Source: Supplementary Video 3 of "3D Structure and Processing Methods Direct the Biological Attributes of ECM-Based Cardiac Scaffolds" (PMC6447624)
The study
The authors make three scaffolds from one material, decellularized porcine cardiac extracellular matrix (pcECM): a decellularized patch (D-patch), an electrospun patch (ES-patch) and a genipin-crosslinked hydrogel. They compare the scaffolds' composition, structure and mechanics, and how human mesenchymal stem cells and human induced pluripotent stem cell-derived cardiomyocytes (hiPS-CM) behave on them.

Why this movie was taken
It belongs to a set of three videos of hiPS-CM seeded on the pcECM scaffolds. Cells were seeded at day 17–21 of differentiation, 30,000 per well, in 96-well plates. The caption does not name the scaffold; from the usual order (D-patch, ES-patch, hydrogel) this is probably the hydrogel, but that is unsure. Single panel, apparently transmitted light, with no evident fluorescent marker. No electrical pacing is mentioned for these videos. Culture age at filming, frame interval and scale are not given, and no clock or scale bar is visible in the frames supplied.

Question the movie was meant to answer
Is there any contractile activity in the hiPS-CM culture on this scaffold, and if so where, with what rhythm, and how is it coordinated across the field?

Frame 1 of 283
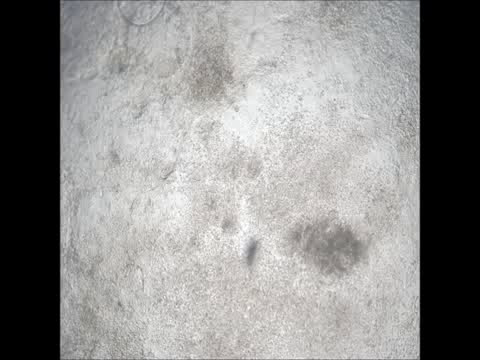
The system is a sheet of human iPS-derived cardiomyocytes living on cell-free pig heart matrix, probably the genipin-crosslinked hydrogel. At this stage of differentiation such cells typically fire without pacing: the membrane drifts to threshold, calcium enters and triggers further release from the sarcoplasmic reticulum, and myosin pulls on actin in the sarcomeres until calcium is pumped away. Integrins pass that force to the matrix, while cadherin junctions pass it between neighbours and gap junctions carry the excitation. With no label for voltage or calcium, displacement of cells and matrix must serve as the readout. Well-coupled cells should twitch together or in a rapid wave; isolated islands should keep their own rhythms.

At this moment the culture appears as a granular, fairly continuous layer of cells and matrix in which single cell borders and striations cannot be resolved. Two dense, soft-edged masses, one in the upper part and a darker one lower on the opposite side, block more light, so they are probably thick cell clusters, although folded or denser matrix could look the same. Smoother, brighter areas may hold fewer cells. One still frame cannot separate contraction from rest, so beating, its origin and its coordination all remain open.

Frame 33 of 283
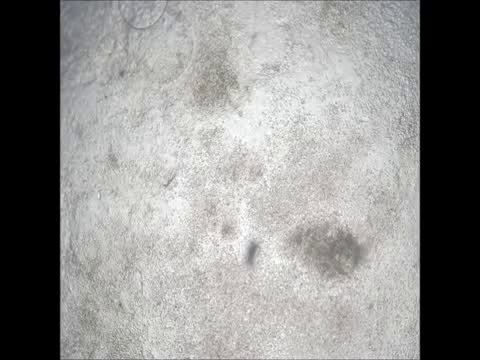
The cell-matrix layer changes its mechanical state once. The upper cluster and the fine strands beside it first swing sideways toward the bright gap, then drop toward the middle of the culture, mostly between frames 7 and 11, and stay near their new position through frame 33. The cluster travels almost 2% of the field's height. The lower dense mass moves a little over half as far, and the matrix near the bottom edge moves too, but less and mainly before frame 5, so the tissue between the two masses shortens. Stage drift would carry everything equally, so this uneven, unevenly timed motion points to real deformation, most likely by cardiomyocytes whose sarcomere force reaches neighbours and the soft matrix.

Which state is contracted remains unclear: the cells may have shortened here, or frame 1 may have caught them already contracted and the layer then relaxed. Passive settling of a soft gel is not excluded. With no return yet, this is one displacement, not a rhythm; a repeat along the same path would favour beating.

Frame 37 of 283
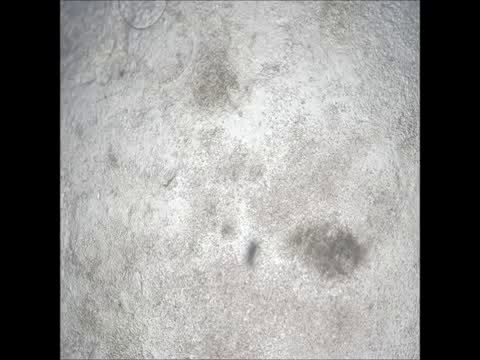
The cell-matrix layer stays mechanically quiet over these four frames. The upper cluster, the lower dense mass and the small dark body beside it keep their positions and spacing, so no new twitch and no return toward the frame 1 arrangement is visible. The fine grain differs mainly through video compression, so it should not be read as cells moving.

The layer has now held this position for about 20 frames, longer than the shift itself took. Spontaneously beating hiPS-CM in other cultures usually spend more of a slow cycle relaxed than shortened, with calcium cleared from the cytosol and few cross-bridges pulling. The hold therefore leans slightly toward this being the resting state, with frame 1 caught during contraction. Without a frame interval, a sustained contraction or a gel that has simply settled remains possible. A brief excursion that comes back to this same position would support rest.

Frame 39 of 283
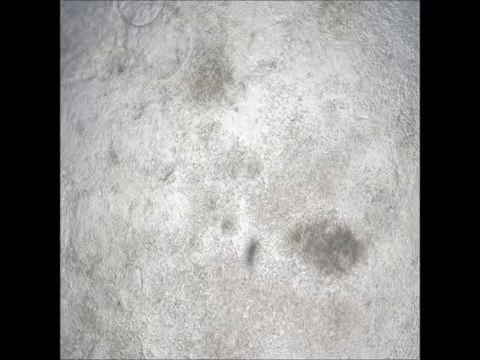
The cardiomyocytes have probably begun a twitch. Within two frames the upper cluster, with the strand and small bodies around it, is pulled away from the middle of the culture, back toward its frame 1 arrangement. The lower mass and even the matrix near the bottom follow in the same direction, by roughly half to two thirds as much, while the elongated dark body beside the mass hardly moves. The layer also narrows by nearly 1% from side to side, and the lower mass itself shrinks slightly in both directions. A stage jolt would shift the layer without shortening it, so cells are pulling, perhaps hardest near or beyond the upper edge, although shrinkage of the mass hints that cells there shorten too.

The speed helps assign the phases. This pull takes two frames or fewer, while the opposite return took about four after the sideways swing. Quick shortening and slower return are typical of cardiomyocytes: calcium release recruits cross-bridges quickly, while calcium removal and elastic recoil take longer. The long hold was therefore probably rest, and frame 1 probably a contracted state. The earlier "shortening" between the masses now looks like recoil. Rhythm still needs another cycle.

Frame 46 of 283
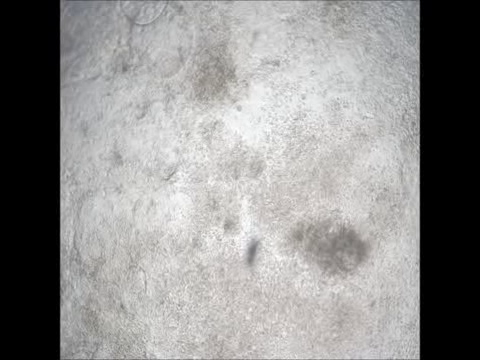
The cardiomyocytes are probably still contracted and near peak pull, but the shape of the contraction has changed. Since frame 39 the upper cluster has been drawn further toward the upper edge, to almost 2% of the field's height from rest, while most of the layer swings sideways toward the bright-gap side. The matrix near the bottom has already slid back, so the lower half is now stretched by 2 to 3% along the line of pull. The elongated dark body barely moves.

The lower mass passes from slight shortening to a similar sideways stretch, because its outer flank swings further than its inner flank. Meanwhile the tissue on the opposite side of the culture keeps narrowing, by about 2.5%. Probably some cells are releasing while others still hold, so early-relaxing tissue is stretched by later or stronger neighbours. In flat hiPS-CM sheets contraction can likewise start at several sites, and parts of a sheet may be passively stretched [PMC7511828]. Inertia-free rebound of a soft matrix is an alternative.

The layer follows the same sequence it showed from frame 1. If that was a beat, one cycle lasts about 38 frames, but a further beat must confirm it.

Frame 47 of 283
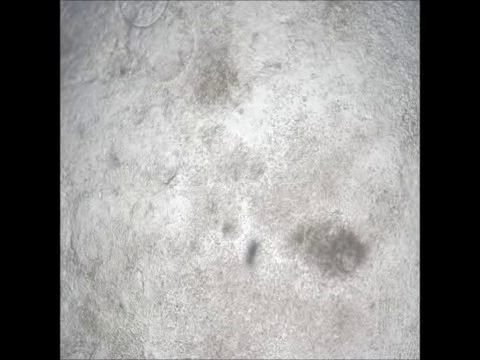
The layer is now in the main part of its relaxation. The upper cluster, its small neighbour and the strand below move inward together in a single frame, giving up more than half of the pull, and the lower mass gives up about as large a share of its own smaller displacement. The elongated dark body stays put.

The pattern also spreads. Structures on the outer side of the cluster move outward, while those toward the bright gap drift slightly the other way, so the layer goes from about 0.7% narrower than at rest to slightly wider. That is what release of shortened cardiomyocytes should produce: as calcium falls and cross-bridges detach, the stretched matrix springs back. The layer lies to the bright-gap side of its resting place, so it is returning by a different route from the one along which it was pulled.

This recoil is about as abrupt as the pull, so speed alone is a weak guide to phase. A new contraction elsewhere is possible but less likely; settling into the earlier long-held arrangement would support relaxation.

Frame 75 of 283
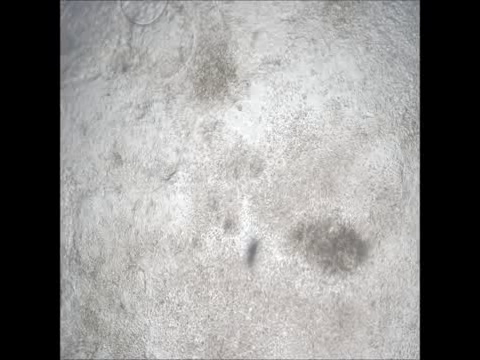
The cardiomyocytes have contracted again, so the motion is probably beating. After frame 47 the layer finishes its recoil by about frame 53 and holds its relaxed arrangement through frame 66. A new pull is already more than half developed at frame 68, with the cluster, the strand and the whole layer shifted toward the upper edge, and it grows through frames 70 and 72. By frame 74 the cluster is near its greatest displacement and the layer has swung toward the bright-gap side. The outer flank is drawn inward, so the tissue on that side is narrowed by about 2%. This is the same sequence as the beat at frame 39: pull, sideways swing and stretch of the lower mass. The elongated dark body again stays still, perhaps because it is poorly attached to the moving layer.

With no pacing mentioned, the likely trigger is spontaneous depolarization followed by calcium release. Matching the two beats stage by stage puts them about 30 frames apart, shorter than my 38-frame estimate. If frame 1 was a contraction, the rhythm is somewhat irregular.

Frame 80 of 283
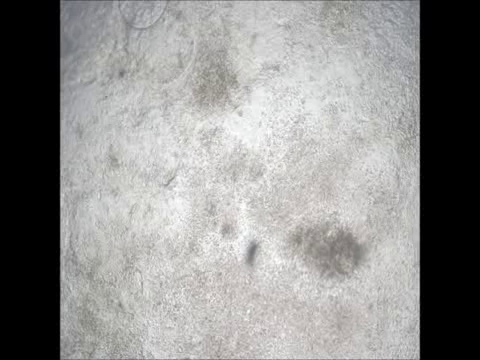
The cardiomyocytes have relaxed from their second contraction. The upper cluster, the strand below it and the small body beside the bright gap are all back within a few percent of their resting places, and bodies on the outer flank have swung outward again. The course of the recoil is hidden, because the recording shows no new picture between frames 74 and 80, so the apparent hold in between is not a measured plateau. Falling cytosolic calcium would let cross-bridges detach, and the stretched matrix would then recoil.

The lower mass and the matrix near the bottom return as well. The mass was slightly shrunk in both directions at frame 68 and stretched sideways by frame 74, just as in the previous beat. Drag through the matrix alone does not easily explain that early shrinkage, so some cells in the mass probably contract early, although this cannot be confirmed without a calcium signal. Both beats last about 12 to 15 frames from onset to rest, a brief contraction separated by a longer rest. This repeat makes passive gel settling unlikely, but two clear onsets still cannot establish regularity.

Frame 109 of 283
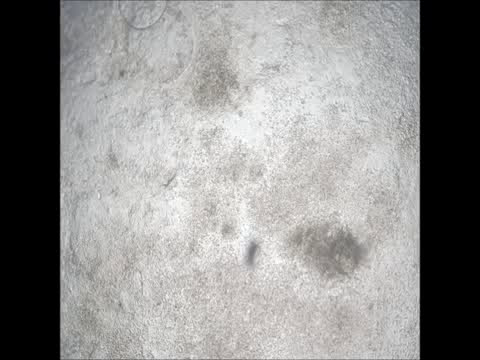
The cardiomyocytes are at rest. The recoil was already complete at frame 80, and through frame 109 the cluster, the small body beside the bright gap and the strand below all hold their places, with no pull toward the upper edge. The matrix has returned to the same arrangement after each twitch, as an elastic support should.

The next beat is late. The last two onsets were about 30 frames apart, which would put another at about frame 98, yet about 40 frames have now passed without a visible one. New pictures come only at intervals here, near frames 86, 92 and 101, and all show rest; those gaps are shorter than the roughly 12 to 15 frames of an earlier beat, so up to frame 101 a twitch of ordinary length should have been caught. After frame 101 the picture simply repeats, so a pull beginning just before frame 109 would not show. The rhythm therefore looks irregular. The pacemaking cells may be drifting to threshold at a variable rate, or an impulse may have failed to reach the contracting group; without voltage or calcium signals these cannot be distinguished.

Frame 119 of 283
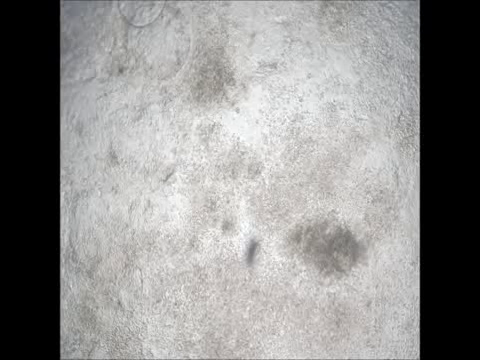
The cardiomyocytes have twitched a third time, probably when pacemaking cells reached threshold and calcium release re-engaged the sarcomeres. The upper cluster, the strand below it and the body on the outer flank all shift toward the upper edge, while the small body beside the bright gap also moves inward toward the cluster. This is the same convergence as before, so the same cells probably drive each beat. The layer stands exactly where it stood at frame 68, a pull still building rather than at its peak.

The lower half of the layer has moved about as far on average as the upper half, including matrix near the bottom. The lower mass is narrowed by about 2% and shortened by about 1% along the pull. A passively dragged body would not be expected to shrink in both directions, so weak contraction of its own now looks likelier than drag alone. The elongated dark body barely moves.

The match to frame 68 places the onset only a frame or two before this picture, about 50 frames after the last, against 30 before, so the rhythm is irregular. One dropped beat in a steady rhythm should have taken about 60 frames, so my failed-impulse idea looks less likely than variable pacemaker firing.

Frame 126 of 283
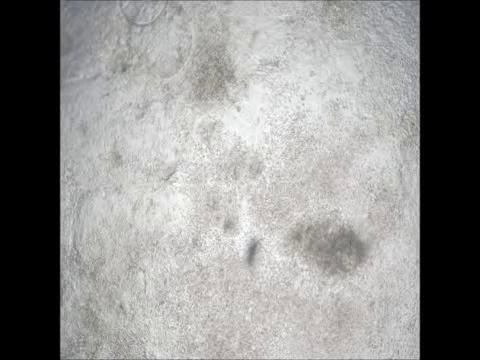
The third contraction has deepened and is near its peak. The upper cluster has been drawn further toward the upper edge, by well over half as much again as at frame 119, and the layer has swung toward the bright-gap side. The outer flank of the culture is now narrowed by about 2.6%, while the matrix near the bottom has slid back almost to rest and the lower half is stretched by about as much along the line of pull. The same arrangement appeared between frames 43 and 45, just before the main recoil, so cytosolic calcium is probably starting to fall although many sarcomeres still hold tension.

The lower mass changes from shrunken to stretched sideways, its outer flank swinging further than its inner flank. This sequence has now followed the pull in three beats, which argues for an orderly difference in timing between regions, with cells near the lower mass letting go early and being stretched by others, rather than for an independently paced second group. Delayed rebound of the soft matrix could give a similar swing. The shape change itself excludes simple stage drift. A return of the upper cluster with the outer flank fanning outward should follow.

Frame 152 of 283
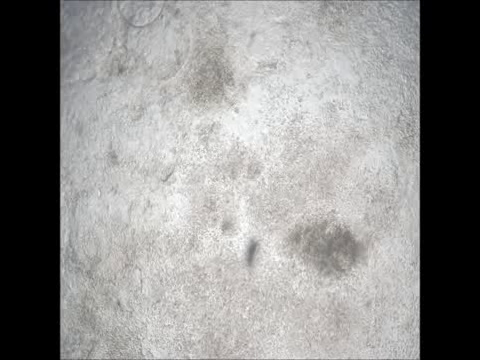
The cardiomyocytes complete their third relaxation, rest, and then begin a fourth twitch. By frame 133 the upper cluster, the strand and the small body beside the bright gap have returned toward the middle, while the outer-flank body has moved outward, as expected when calcium is cleared and cross-bridges release. The picture then repeats until frame 151, so the rest is seen at its start but not followed.

By frame 152 the cluster and strand are pulled back toward the upper edge, and the gap-side body converges on the cluster. The lower half moves with them, and the lower mass is again shrunk in both directions. The layer matches the stage seen at frames 68 and 119, so the same cells have probably shortened again and the pull is still building. This onset falls about 33 frames after the last, give or take the uneven recording, so firing remains spontaneous but variable.

The lower mass has now gone through the same early shrinkage in each clear beat. That fits cells in the mass being activated together with the upper region, through gap junctions or mechanically, better than a second rhythm of its own.

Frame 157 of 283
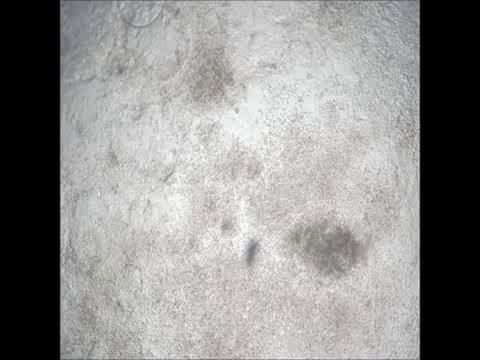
The fourth contraction cannot be followed beyond its early pull. The upper cluster, the strand below it, the outer-flank body and the gap-side body keep their frame 152 positions through frame 157, but the recording repeats one picture here, so this is not a measured plateau. The repeated view shows the layer only a little over half as far from rest as at the peak of the second beat, and before the sideways swing. In the first beat, when pictures came every second frame, the layer was never still during contraction: it was pulled further and then swung sideways. The cardiomyocytes therefore probably went on shortening unseen, as calcium release recruited more cross-bridges and the matrix took up the tension; neither force nor calcium is visible here.

The lower mass shows the early, shrunken state seen at frames 68 and 119, and its more even interior at frame 157 is a video coding change. On the pattern of the earlier beats, a return toward the middle should follow soon.

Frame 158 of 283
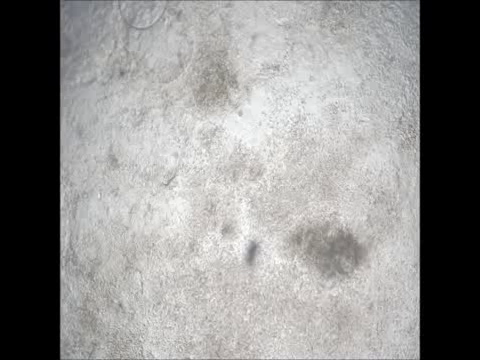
The cardiomyocytes have released their fourth contraction, the return the last note expected. The upper cluster, the strand below it and the outer-flank body are back within about a tenth of a full excursion of their resting places. The gap-side body and the cluster end further toward the bright gap than the outer-flank body does, so the tissue has spread apart again. As in earlier beats, calcium is probably being pumped back into the sarcoplasmic reticulum, cross-bridges detach, and the stretched matrix recoils.

The whole return appears in one step because the recording skips from the early pull to near rest, so the peak, the sideways swing and the speed of recoil were not recorded. The lower mass regains its resting width, having been narrowed at frame 152. The elongated dark body barely moves.

Near-rest comes only about 7 frames after the apparent onset, against 12 to 15 in the first two beats. Either this twitch was briefer or the frame 152 picture appeared late; if it was late, the fourth onset could be several frames earlier than it seems.

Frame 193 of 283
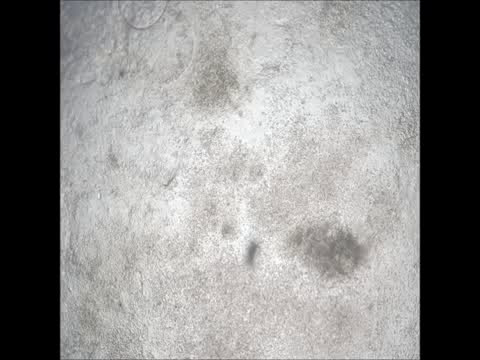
The cardiomyocytes stay relaxed after their fourth beat, probably in diastole, with little calcium in the cytosol and few cross-bridges attached. The upper cluster, the strand below it, and the outer-flank and gap-side bodies keep essentially the same positions from frame 158 through frame 193, apart from a last slight settling by frame 170, so the matrix again holds its resting shape.

About 42 frames have passed since the fourth onset without a visible successor, longer than the first interval of about 30. This fits a slow, variable drift of the pacemaking cells toward threshold. New pictures come only near frames 170 and 183 and all show rest; a beat of the usual 12 to 15 frames would hardly fit between them, although a briefer twitch cannot be ruled out.

The lower mass and the elongated dark body also stay still; the mass's sharper texture is probably a video coding effect. With the upper region quiet, the mass shows no beat of its own, which weakens the idea of a second, independently paced group and favours its being activated or dragged along with the upper region.

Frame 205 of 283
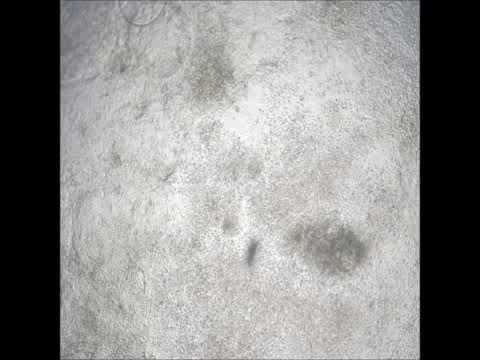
The cardiomyocytes have twitched a fifth time, probably after a slow drift to threshold triggered calcium release, and are near peak shortening. By frame 202 the upper cluster, the strand below it and the outer-flank bodies have been pulled toward the upper edge, while the gap-side body moves up and toward the cluster and the outer flank draws inward. This is the familiar convergence, so the same cells probably drive it. The layer matches frame 43 of the first beat: the sideways swing has begun, the matrix near the bottom has already slid back, and the lower mass is stretched sideways by about 2%. The early pull itself was not recorded, and frames 202 to 205 repeat one picture, so they cannot show whether release has started.

The elongated dark body stays put.

Back-dating by that match puts the onset near frame 197, about 46 frames after the fourth. A hidden beat midway would need intervals of about 23 frames, shorter than any seen so far, so it looks unlikely. The measured intervals (about 30, 50, 33 and 46) hint at short-long alternation, but random variation in pacemaker firing fits too.

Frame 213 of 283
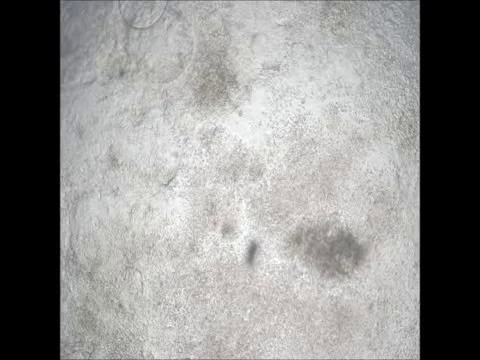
The cardiomyocytes have released their fifth contraction. Calcium has probably been returned to the sarcoplasmic reticulum, so cross-bridges detach and the stretched matrix recoils. By frame 213 the upper cluster, the strand below it and the round outline at the upper edge have nearly reached their resting places. The gap-side body and the outer-flank body have swung apart, the same fanning out seen after earlier beats, so the same cells have probably shortened and let go again. The recoil fell between two recorded pictures, so its speed is unknown.

The small dark body beside the elongated one travels with the layer while the elongated body stays fixed. So sharp a difference between neighbours supports the elongated body lying outside the moving tissue, perhaps at another depth, so its stillness says little about local force.

The lower mass narrows on this return because it was last seen stretched, at frame 205. At frames 119 and 152 it was seen earlier in the beat, when it was shrunken. Its shape thus depends on the stage of the beat: it shrinks during the pull, is stretched during the swing, and regains its width at rest.

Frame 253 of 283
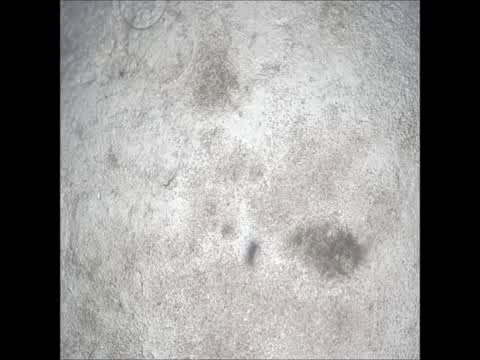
The cardiomyocytes stay relaxed after their fifth beat, probably in diastole with little cytosolic calcium and few attached cross-bridges. The upper cluster, the strand below it and the gap-side and outer-flank bodies keep nearly the same places from frame 213 through frame 253, apart from a last slight settling by frame 219, with no convergence toward the upper edge. The matrix has again returned to its resting shape.

About 56 frames have now passed since the fifth onset without a visible beat, beyond the longest interval so far. A short-long alternation would have put a beat near frames 227 to 230, and the pull or recoil should then have shown in the sparse pictures around frames 236 to 243, which show rest. Its absence favours variable pacemaker firing, although no new picture is recorded between frames 219 and 236, so a short twitch inside that gap could have been missed.

The lower mass also holds its position, its crisper texture being probably a coding effect, so it again shows no independent beat while the upper region rests.

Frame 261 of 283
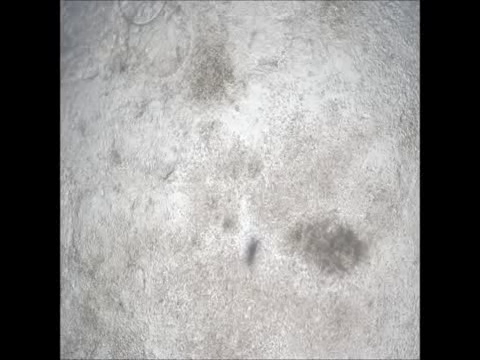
The cardiomyocytes have contracted a sixth time, probably after their pacemaking cells reached threshold and released calcium onto the sarcomeres. About two thirds of the pull toward the upper edge is in place by frame 259, and the upper cluster and gap-side body are drawn clearly further by frame 261. The outer-flank body shifts inward and the gap-side body moves toward the cluster, the familiar convergence, so the same cells probably drive this beat.

At frame 259 the upper, middle and lower parts of the layer have all moved about equally toward the upper edge, and the lower mass is shrunk by about 1% in both directions. By frame 261 the matrix near the bottom is already sliding back while the cluster still advances, so the lower half begins to be stretched. The small dark body beside the elongated one travels about as far as the cluster and strand.

Onset falls about 60 frames after the fifth, the longest interval yet where alternation predicted a short one. Variable pacemaker firing fits better, although a missed twitch between frames 219 and 236 would split the interval in two.

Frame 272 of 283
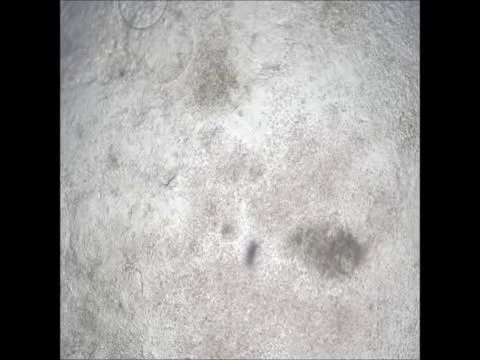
The cardiomyocytes have relaxed from their sixth contraction, and here, with pictures every two or three frames, the release can be followed. The upper cluster and its neighbours hold near peak through frame 265, give way between frames 265 and 270, and are almost at rest by frame 272. Probably calcium is being pumped back into the sarcoplasmic reticulum over several frames, cross-bridges detach progressively, and the stretched matrix recoils. Recoil takes about seven frames against two to four for the pull, which supports slow return after fast shortening.

The recoil has two steps. The cluster and gap-side body first swing sideways by more than half the length of the pull, then move mainly inward along with the strand and small dark body. The matrix near the bottom returns before the cluster does, by frame 265. The lower mass's outer flank swings outward until frame 267 and then draws back, so the mass goes from shrunken to about 2% stretched to rest, the order pieced together from earlier beats. Cells near the mass probably shorten and release early and are then stretched by neighbours still holding; in other hiPS-CM sheets relaxation also spreads from one region to the rest [PMC7511828]. Viscoelastic rebound remains possible.

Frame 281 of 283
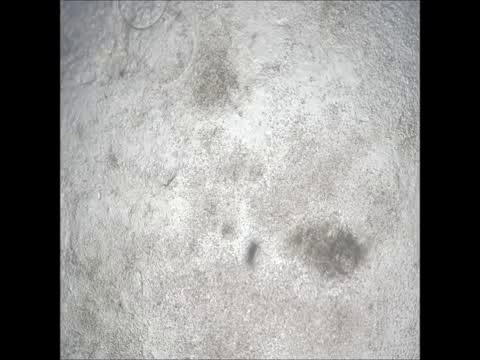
The cardiomyocytes have finished their sixth relaxation and are at rest, probably with cytosolic calcium low again and few cross-bridges attached. The upper cluster, the strand, the small dark body and the outer-flank body keep their places from frame 272 through frame 281. The lower mass also stays put; its changed texture appears with a video coding refresh around frame 277, so it is not evidence of contraction. Only about 23 frames have passed since the sixth onset, so this silence says little about rhythm.

Taken together, the culture contracts spontaneously: six twitches are visible, plus a probable earlier one caught at frame 1. Their irregular spacing fits variable pacemaker firing. The same sequence recurs whenever it is recorded: a pull of the whole layer toward the upper edge, a sideways swing with early return of the bottom, then recoil. This suggests one shared activation with regional differences in timing. The lower mass shrinks early in the beats whose onset is recorded, so it probably contracts weakly itself, although without calcium or voltage signals electrical coupling remains unproven.

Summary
The system is a layer of human iPS-derived cardiomyocytes on pig heart matrix, probably the hydrogel. In such cells, spontaneous depolarization releases calcium, sarcomeres shorten, and adhesions pass the force to neighbours and matrix. Here only the resulting deformation is visible. Frame 1 probably catches a beat already under way, released mainly over frames 7–11. Six further twitches begin at about frames 38, 67, 118, 151, 197 and 258. The recorded stages of every beat fit one sequence. First the whole layer, including the bottom, is pulled toward the upper edge and narrows, and the lower mass shrinks slightly. Then the upper cluster advances to almost 2% of the field's height, the layer swings toward the bright-gap side, and the bottom returns early, so the lower half and the lower mass are stretched. Finally everything recoils. Where pictures were frequent, the pull took about two to four frames and a whole beat about 12 to 15, as expected when calcium is released quickly and cleared more slowly. The matrix returns to nearly the same shape each time, so it behaves elastically. This repeated shortening and stretching, not the stillness of the elongated dark body, excludes stage movement; that body probably lies outside the moving tissue.

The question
The movie answers partly. Contractile activity is clear: the layer is pulled at frames 1–7, 39–45, 68–74, 119–126, 152, 202 and 259–265, and at rest by frames 13–37, 53–66, 80–109, 133, 158–193, 213–253 and 272–281. Displacement is greatest around the upper cluster at the peak, but the early pull moves the upper and lower halves about equally. The strongest source may lie near or beyond the upper edge. The rhythm appears irregular, with intervals of about 38 (if frame 1 was a beat), 30, 51, 33, 46 and 61 frames. From about frame 74 the recording often repeats one picture for many frames, so apparent plateaus are not real, later onsets are uncertain by several frames, and a short twitch between frames 219 and 236 could be missed; without a frame interval no rate follows. Motion is coordinated as one event across the field with a fixed regional order, and no independent beat appears elsewhere. Whether distant cells fire electrically or are partly dragged cannot be told.

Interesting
First, the tissue does not return along the path it was pulled. The sideways swing and early return of the bottom recur in each beat followed through them (frames 39–47, 70–74, 119–126, 259–272). Cells may relax at different times, so some tissue is stretched by neighbours; in other hiPS-CM sheets contraction starts at several sites and relaxation spreads from the centre [PMC7511828]. Viscoelastic rebound is the alternative. I am confident of the motion, unsure of the cause. Displacement mapping with calcium imaging at a high frame rate would separate them.

Second, rest between beats varies widely. Beating hiPS-CM clusters in another study varied by only about 3% in interval [PMC6773847], while here the longest interval is twice the shortest. Variable pacemaker firing is likely, though failed conduction, a missed beat or uneven recording could contribute; confidence is moderate. Longer recordings at a steady frame rate with a voltage dye, then pacing, would test this. The HCN blocker ivabradine slowed such clusters and made them more variable [PMC6773847], so it could probe the pacemaker.

Third, the lower mass never beats alone, yet it shrinks by about 1 to 2% early in every beat whose early pull is recorded, before being stretched. Weak contraction triggered along with the rest explains this better than drag, but thick, out-of-focus tissue makes confidence low to moderate. Troponin and connexin-43 staining, and cutting the matrix between the two masses, would help.

